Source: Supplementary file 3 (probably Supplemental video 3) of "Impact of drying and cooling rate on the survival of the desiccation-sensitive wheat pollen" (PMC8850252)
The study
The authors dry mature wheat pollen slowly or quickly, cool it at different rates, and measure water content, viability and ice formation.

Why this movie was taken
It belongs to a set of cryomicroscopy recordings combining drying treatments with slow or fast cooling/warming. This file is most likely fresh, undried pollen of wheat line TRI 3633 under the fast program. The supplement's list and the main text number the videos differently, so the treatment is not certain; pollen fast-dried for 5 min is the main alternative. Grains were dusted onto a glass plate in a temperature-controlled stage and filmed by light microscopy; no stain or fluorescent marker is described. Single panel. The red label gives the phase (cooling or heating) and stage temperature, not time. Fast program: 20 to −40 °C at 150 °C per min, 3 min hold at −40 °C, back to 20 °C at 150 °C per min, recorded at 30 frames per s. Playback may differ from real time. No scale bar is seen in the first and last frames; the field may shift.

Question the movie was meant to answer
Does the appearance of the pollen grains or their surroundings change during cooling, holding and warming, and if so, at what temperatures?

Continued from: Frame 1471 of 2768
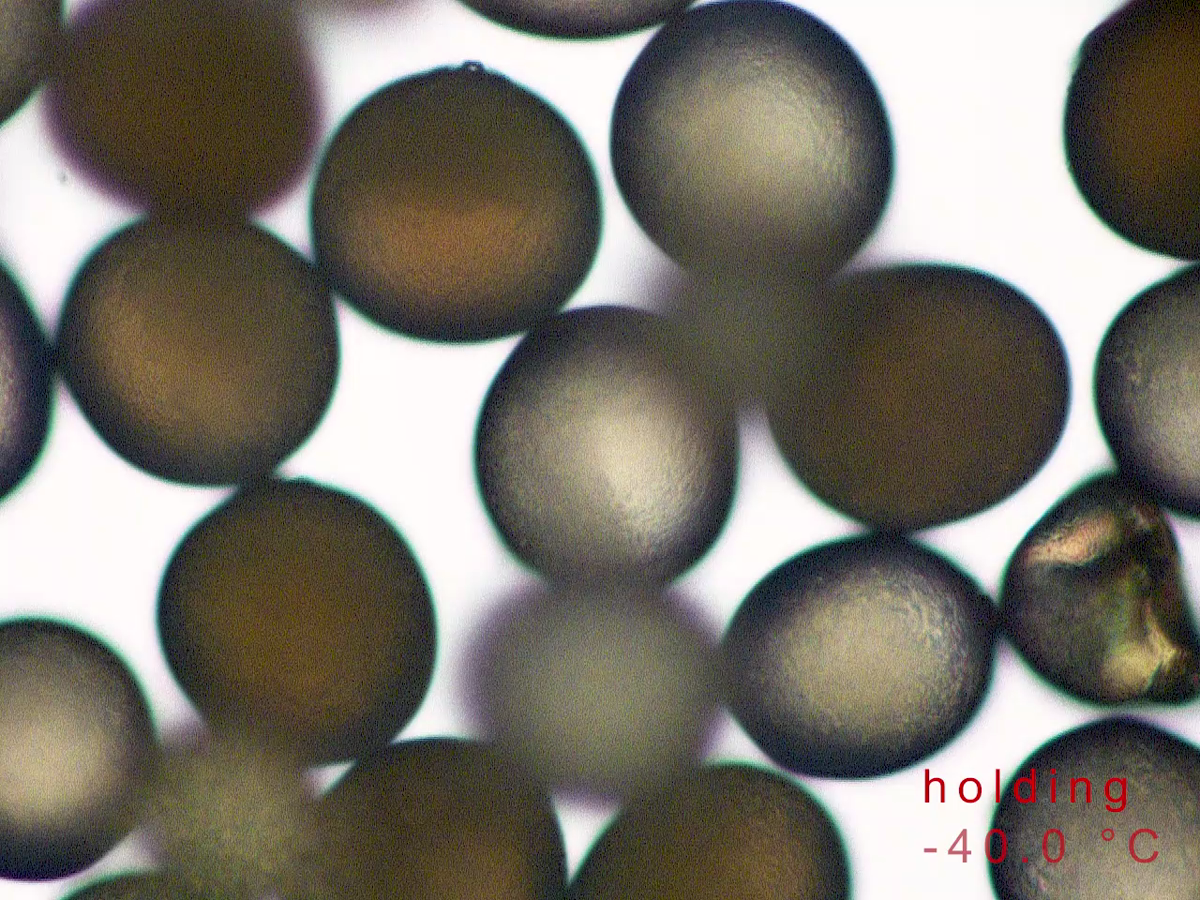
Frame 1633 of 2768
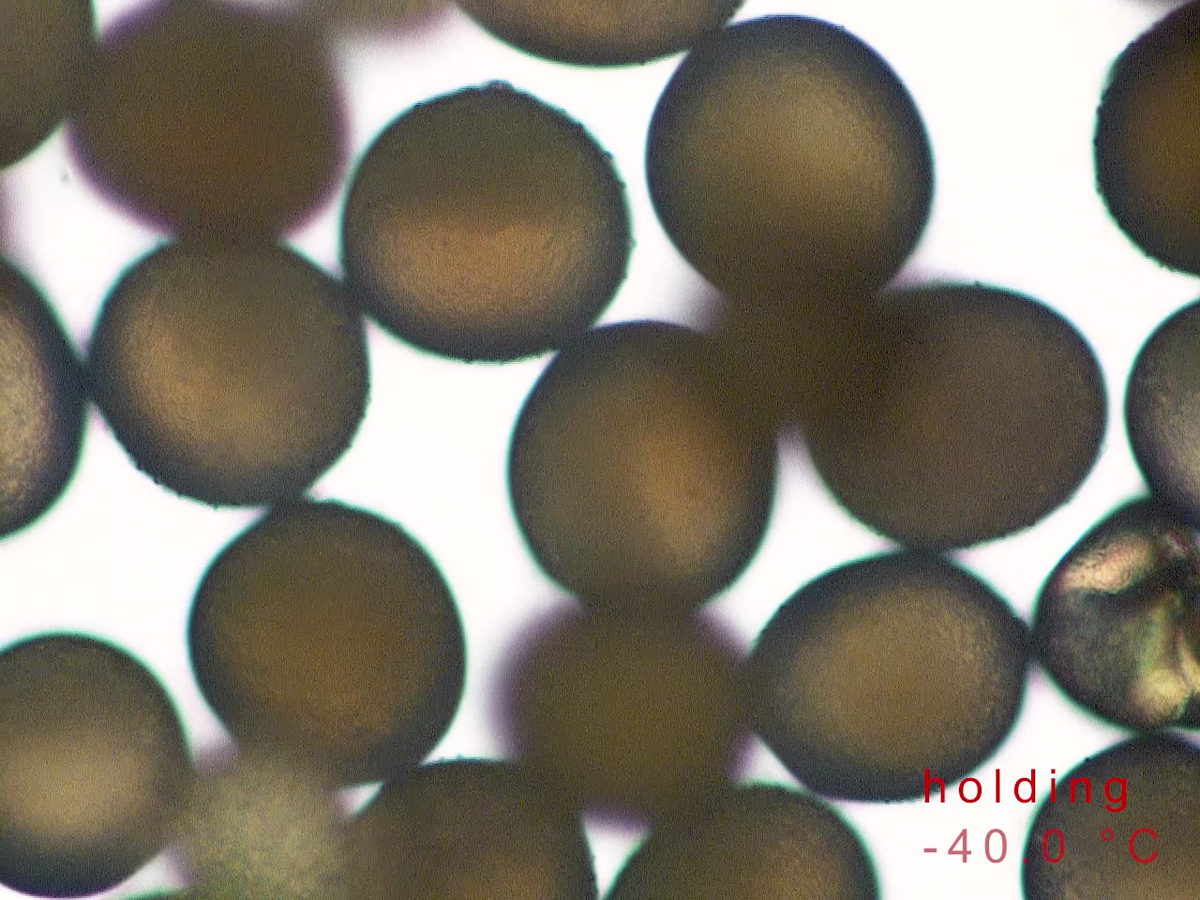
Freezing has now reached most of the remaining pollen grains at −40 °C. The central grain and the out-of-focus grain below it darken within the same 5 frames (under 0.2 s at 30 frames per second), and the grain beside them follows more gradually over the next 0.5 s. The large translucent grain above takes just over a second to darken fully, and the blurred grain beneath it freezes about 1 s after it starts. The round lower edge grain dims more modestly. One pale, blurred grain stays translucent despite frozen neighbours, and the dented grain does not darken.

The central and large upper grains widen by about 1.5%, while those already frozen keep their size, so expansion accompanies freezing grain by grain. Midway, frozen and unfrozen grains alike brighten together as the camera adjusts; that is not thaw.

The simultaneous freezing of two overlapping grains weakens the idea that every grain nucleates independently: ice seeding at contacts is possible, though the pale grain shows that contact does not ensure it.

Fine bumps now roughen the outlines of several early-frozen grains, including around the pore. They may be frost from water vapour escaping as freezing releases heat and warms the grain; expelled water or sharper focus on exine relief are alternatives. No grain bursts.

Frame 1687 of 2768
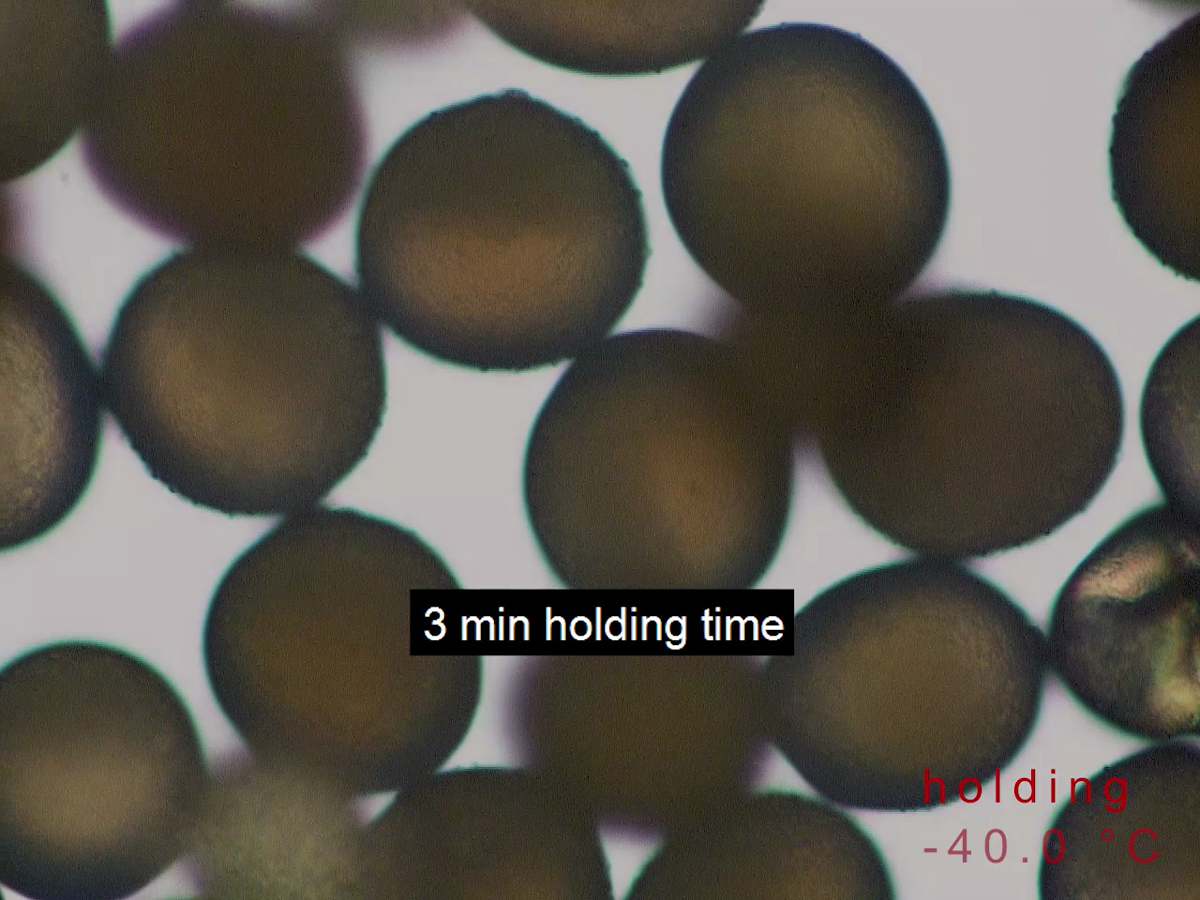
The frozen pollen grains have settled into a stable state, with no further freezing visible before the picture fades. Their diameters stay constant, with the central and pore-bearing grains within about 0.5%, so any swelling ended with the darkening itself, as expected if most of the readily freezable water had crystallised in that burst. The pale, blurred grain stays translucent, and the dented grain is unchanged. The bumps on early-frozen grains persist without clear growth, while the later-frozen central grain still has a smooth outline. This is compatible with frost laid down around freezing, though focus could also differ. No grain bursts or leaks.

The final dimming affects the background too, so it is an editing fade, not ice. Its "3 min holding time" caption suggests that the rest of the hold is cut here. With playback in real time, freezing began about 18 s into the hold. Slow ice coarsening or late freezing could fall within the gap.

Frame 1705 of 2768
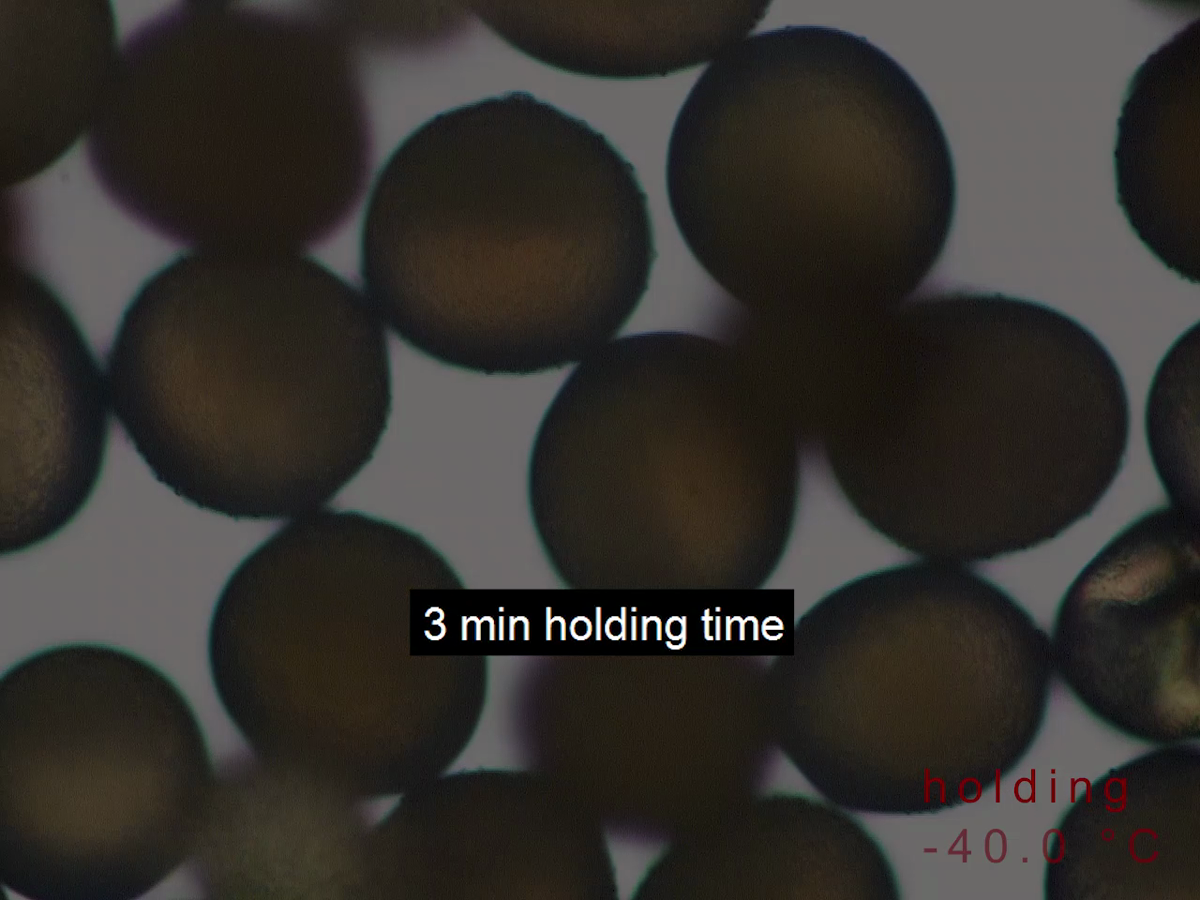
The pollen grains do not visibly change in these 18 frames (0.6 s at 30 frames per second). The whole picture, background included, dims together as the fade continues, so the extra darkness is not new ice. The frozen grains keep their diameters, the bumps on the early-frozen ones neither grow nor vanish, and the pore-bearing grain does not leak. The pale, blurred grain still stands out as more translucent than its neighbours, and the dented grain keeps its fold, so neither shows late freezing before the cut.

This short quiet period fits cells whose rapid ice formation is over. In other frozen cells, a concentrated solution remains between the crystals, and ice can slowly coarsen during a hold, but the fade would hide any such change here. Warming offers the better test: if the darkening is ice, the grains should clear as it melts, probably a few degrees below 0 °C.

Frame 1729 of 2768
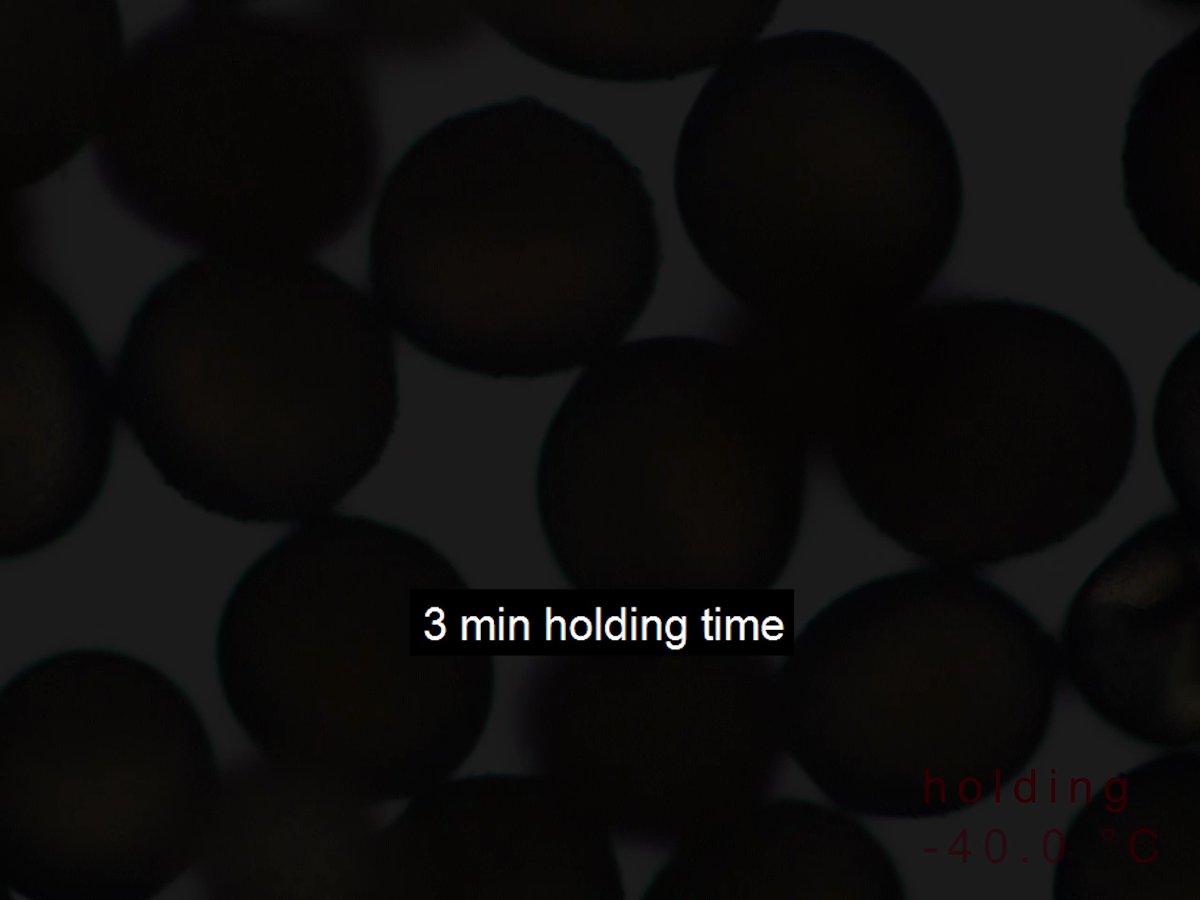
The pollen grains show no visible change over these 24 frames (0.8 s at 30 frames per second). Background and grains dim together as the fade nears black, so the pale grain's loss of contrast is not evidence that it has frozen. Outlines remain readable: the grains keep their size, the bumps on the early-frozen grains persist without clear growth, and the dented grain keeps its shape. No grain bursts or leaks.

At −40 °C the frozen grains probably hold ice crystals within a concentrated, very viscous residue of sugars, proteins and starch-bound water, which would make further change slow. Most of the hold is apparently cut here, so when the picture returns, a darkened pale grain would point to late freezing, and larger bumps would favour frost over exine relief.

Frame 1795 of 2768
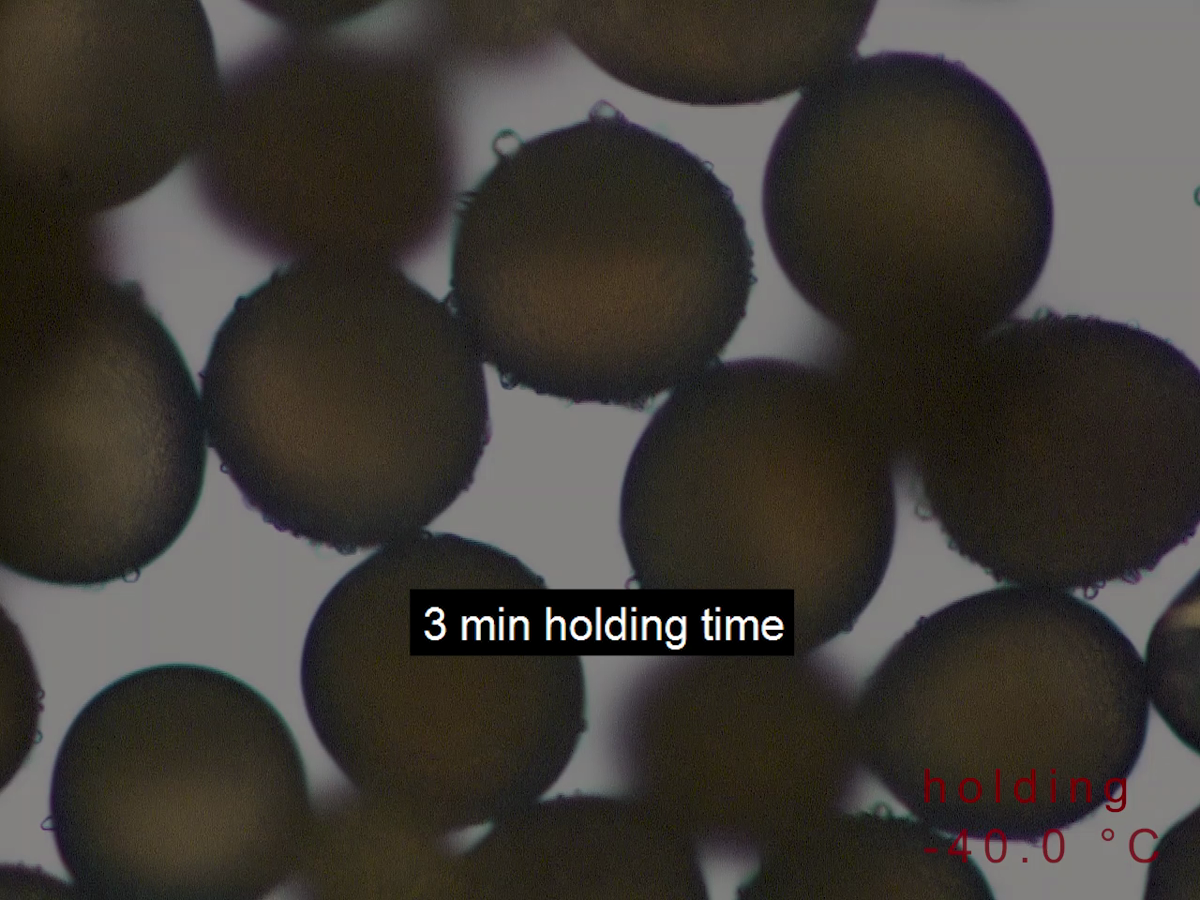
During the hold, most of which the movie cuts out, ice crystals have grown on the outside of the frozen pollen grains. Low bumps have become distinct clear beads and small angular projections, densest on the pore-bearing grain, its lower neighbour and the oval grain, all of which froze early. The late-frozen central grain and the large grain above it have few or none. The match is not perfect: the golden-looking grain froze within the same fraction of a second as two heavily frosted ones, yet carries little. This growth settles my earlier doubt in favour of frost over exine relief. The crystals probably started on grains that froze early, then slowly collected water vapour from the chamber air or neighbouring grains. Some expelled cell water remains possible, but no stream or burst wall is seen.

A bead now sits on the supposed pore, so its shape there no longer reports the operculum. Cell bodies stay plump, so any vapour loss was small. Slight widening cannot be trusted while frost and the fade-in blur edges. The pale grain is still too dim to judge for late freezing, and the dented grain is largely out of view.

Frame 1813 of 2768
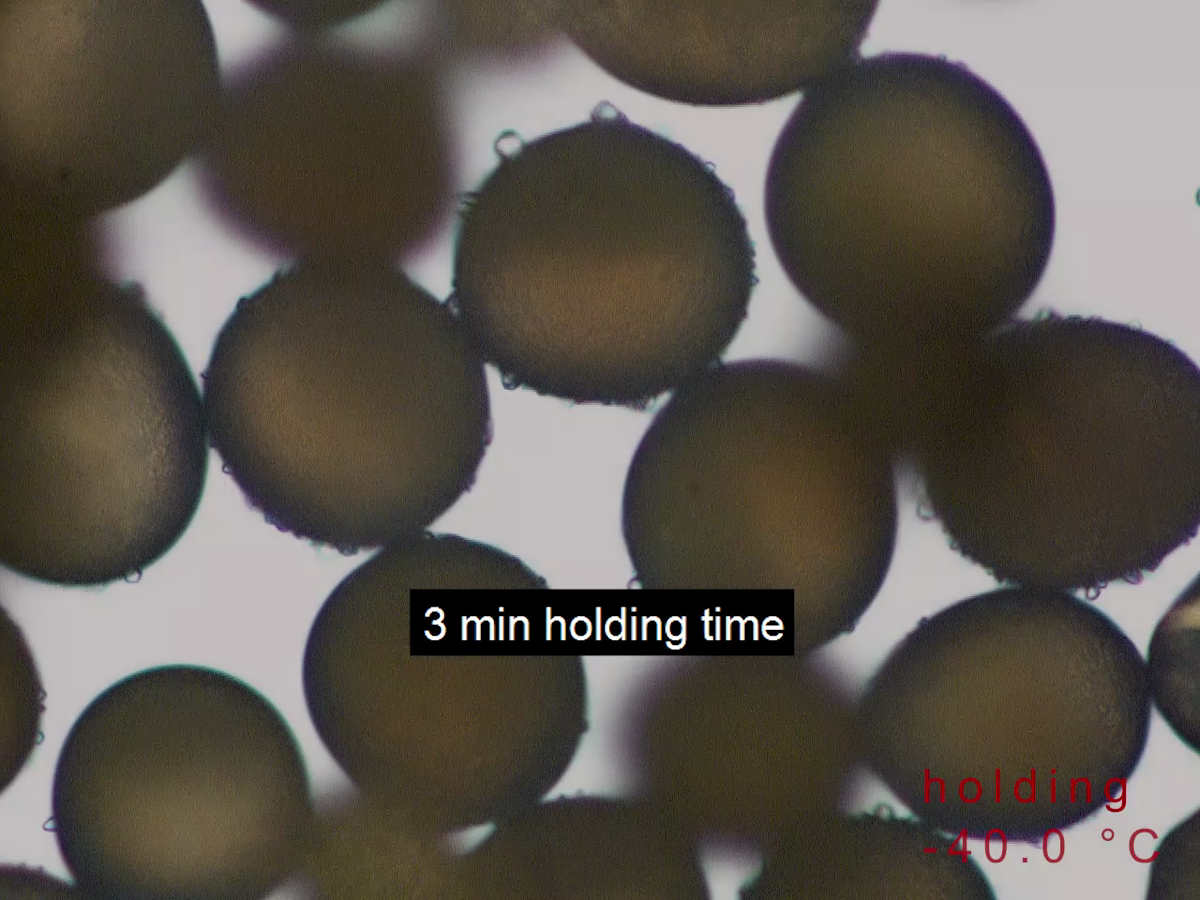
The pollen grains stay frozen at −40 °C and do not visibly change over these 18 frames (0.6 s at 30 frames per second). Background and grains brighten together as the picture fades in, so the paler grain interiors are not thawing.

The frost beads keep their number, size and position, which fits slow vapour deposition over the minutes cut from the movie. Clearer light supports the uneven pattern: the pore-bearing grain and its early-frozen neighbours are densely studded, while the central late-frozen grain carries only a few beads and the large one above it is nearly smooth. Some beads are rounded and clear, so they might be frozen droplets rather than crystals grown directly from vapour.

One blurred grain at the lower field edge remains lighter than the other out-of-focus grains. If it is the pale grain I followed before the cut, it may still be unfrozen or hold less ice, but blur prevents a firm answer. The visible sliver of the dented grain keeps its bright face. No grain has burst or leaked.

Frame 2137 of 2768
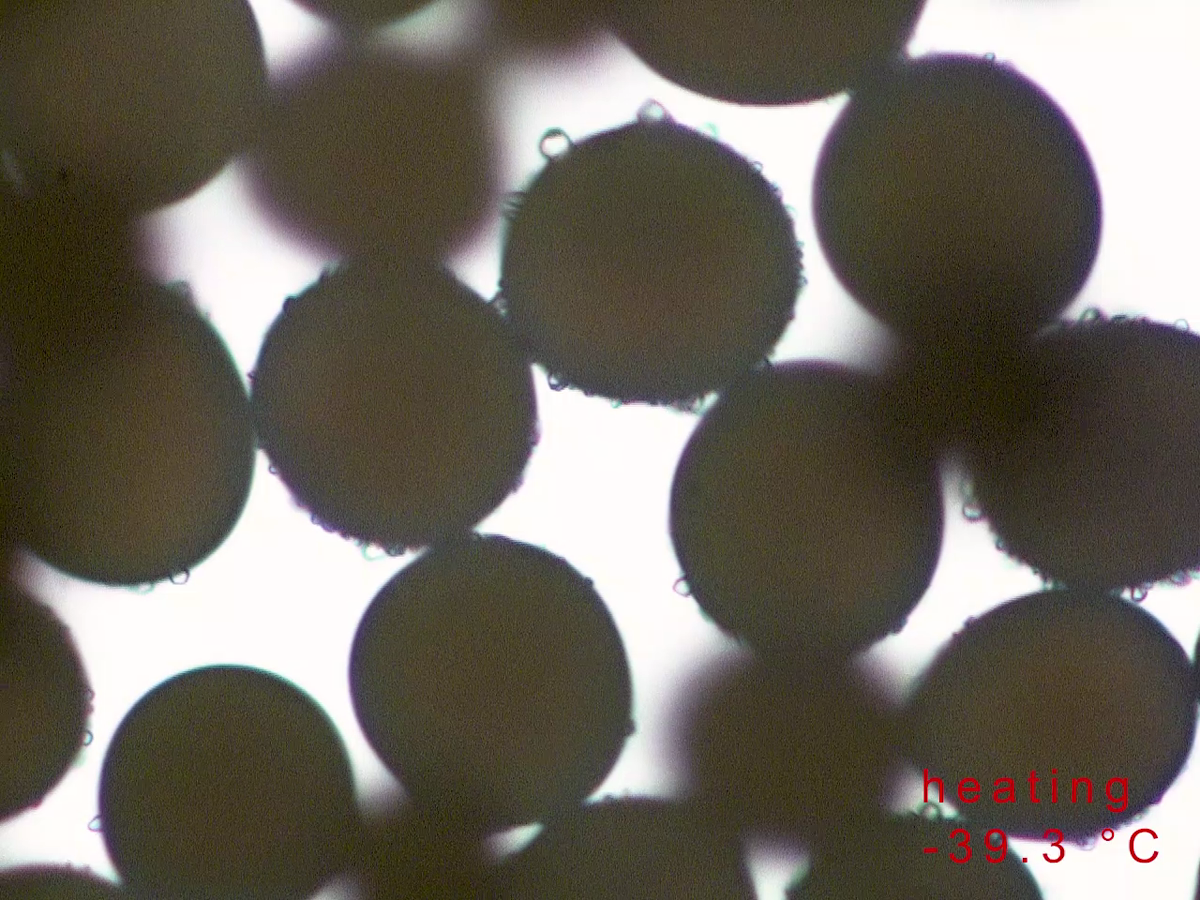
The ice inside the pollen grains is probably coarsening, because their interiors darken further over the last 4–6 s before and just as the heating label appears (30 frames per second). The pale, blurred grain darkens first, and the round, nearly frost-free grain beside it loses about half its brightness within about 3 s. The frosted grains, long since frozen, lose roughly a quarter to a third almost together. Diameters stay within about 0.3%, so little new water can be freezing in most of them. The two paler grains may also be finishing their freezing.

The companion recordings argue that this marks early warming rather than a lighting change. There, frozen fresh and flash-dried grains deepen in the same way only once heating has begun, while grains that never froze stay bright. In mouse oocytes, too, ice hidden during cooling can become visible on warming as small crystals recrystallise into larger ones (PMC3338624). Here the darkening precedes the heating label, so the label probably trails the true stage temperature by at least a few seconds.

No melting is visible: the frost beads persist, and no grain bursts or leaks.

